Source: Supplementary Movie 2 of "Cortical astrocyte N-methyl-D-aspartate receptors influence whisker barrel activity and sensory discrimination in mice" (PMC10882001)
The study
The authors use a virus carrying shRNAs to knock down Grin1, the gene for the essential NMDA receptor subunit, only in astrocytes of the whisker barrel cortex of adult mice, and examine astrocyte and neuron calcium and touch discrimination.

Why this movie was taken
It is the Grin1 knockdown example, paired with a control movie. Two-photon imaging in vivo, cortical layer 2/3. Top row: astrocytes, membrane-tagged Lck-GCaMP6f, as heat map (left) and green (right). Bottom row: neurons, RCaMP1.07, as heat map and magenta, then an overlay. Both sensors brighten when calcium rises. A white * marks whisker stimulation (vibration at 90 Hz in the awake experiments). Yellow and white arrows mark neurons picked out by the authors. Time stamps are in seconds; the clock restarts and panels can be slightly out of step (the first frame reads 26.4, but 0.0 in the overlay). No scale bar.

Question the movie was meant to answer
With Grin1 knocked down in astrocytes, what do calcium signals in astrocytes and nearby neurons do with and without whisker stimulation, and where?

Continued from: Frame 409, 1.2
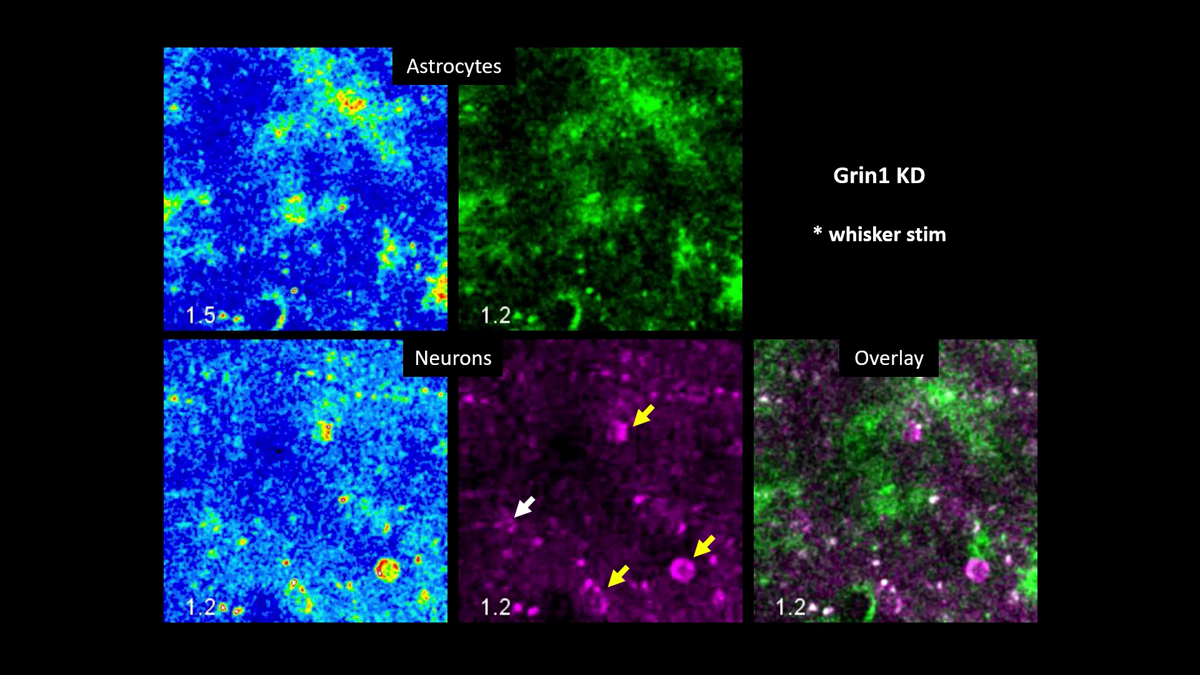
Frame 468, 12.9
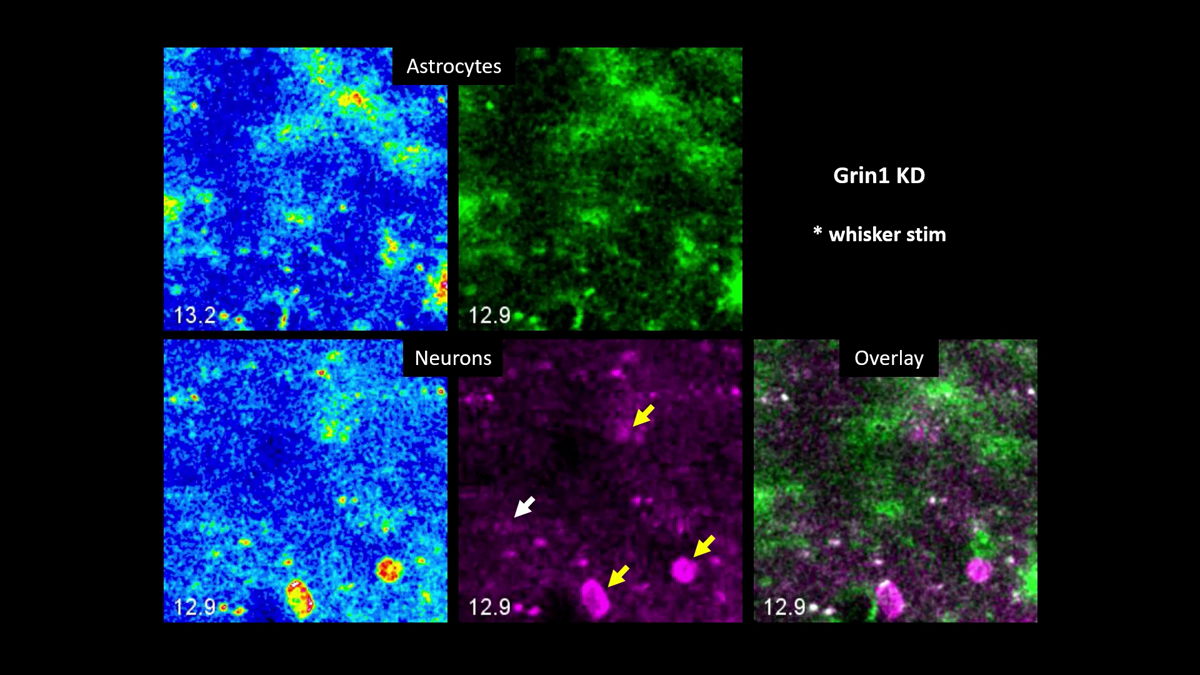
The astrocyte process touching the right yellow-arrowed neuron keeps its Lck-GCaMP6f signal while that neuron falls to near background, which weakens the local coupling I kept open at 1.2. This is the same trial replayed. The right soma has strong RCaMP at 2.7, is only a faint outline from 4.8 to 9.0 during touch, returns as a ring at 10.8 and is filled by 12.9, yet the process shows no matching fall and recovery. Its signal is therefore probably largely resting sensor brightness or calcium set independently of this cell.

Diffuse neuropil RCaMP is modestly higher at 4.8, as sensory input would produce, while the right and upper somata are low. Selective inhibition could help to explain that contrast, but the right soma had begun to fade near 2, before the mark at 3.9, so its activity may simply have lapsed.

The upper astrocyte ends its earlier flare in the first seconds of touch. Beyond it, patches at the field's corner peak near 4.8 and then 6.6 and are gone by 10. The patch on its far arm is rising by 11.4, before the lower soma fills and the perivascular rim breaks up near 12.9, so a late local response or a spontaneous event is more likely than a focal shift.

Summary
In layer 2/3 of the barrel cortex, spiking neurons admit calcium and release glutamate, while astrocyte processes enclose synapses and vessels and raise calcium from internal stores or through membrane channels. One trial is replayed several times, so each event counts once. At 0.0 a central Grin1-knockdown astrocyte already has high Lck-GCaMP6f in two lobes; the upper lobe clears by about 1.2 as the right yellow-arrowed neuron brightens. The upper astrocyte flares, peaks near 3.3 and mostly fades by 6. Stimulation is marked from 3.9 to 12.0. The white-arrowed neuron responds from about 4.5 to 7 and again, more weakly, near 8.4. The right neuron, fading since about 2, is lowest near 10 and returns from 10.5, with the mark still on. Two astrocyte patches at the field's corner peak near 4.8 and 6.6, and one on the upper astrocyte's far arm rises from 11.4, peaks near 13.5 and is gone by 16. Afterwards neurons fire on separate schedules, ending in a bout from 24.9 to 26.4 that astrocytes do not visibly join. Tissue movement, and about a second of shared signal between successive frames, limit confidence in small changes and exact onsets.

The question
The movie answers this partly. Without stimulation, knockdown astrocytes still raise calcium locally and out of step with one another (central cell, 0.0 to 1.5; upper cell, 1 to 6, which runs into touch; a weak branch spot, 20 to 21). Neurons are active at rest in selected somata and neuropil. With stimulation, the white-arrowed neuron and the neuropil respond, while the right and upper somata stay low for most of it. Astrocyte signals around touch are few and small: the corner patches, the first of which starts at or slightly before the mark, and the late far-arm patch. Averaged over the field, the astrocyte signal does not rise with touch. In the paired control movie, by contrast, it climbs by about a tenth and spreads through the astrocyte processes, and does so again when the stimulus recurs. This fits a loss of the widespread touch response after Grin1 knockdown, with local events spared, but one field per condition cannot establish it.

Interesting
First, the sparse events during touch: the corner patches follow one another within two seconds, and the far-arm patch comes about seven seconds after touch begins. They could be residual touch responses, calcium passing between processes, or spontaneous events. I am fairly sure they are real, because the two later ones lie outside the main tissue jerks and all three last seconds, but unsure of their cause. In mice lacking IP3R2, small sporadic astrocyte transients also persist and are attributed to other routes (PMC12293227). Repeated randomised trials, with store release or membrane entry blocked, would separate these.

Second, the right neuron is low during touch while another is recruited, then recovers before touch ends. Its decline began nearly two seconds before the mark, so a coincidental lapse is likeliest, with inhibition perhaps prolonging it. Confidence is low from one trial. Repeated trials with interneurons imaged or silenced would decide.

Third, the lower neuron flashes near 12.9, 15 and 22.5 together with tissue movement. It may only be moving into focus, or the animal's own movement may drive it. Confidence is low. Imaging several depths while recording movement would separate these.

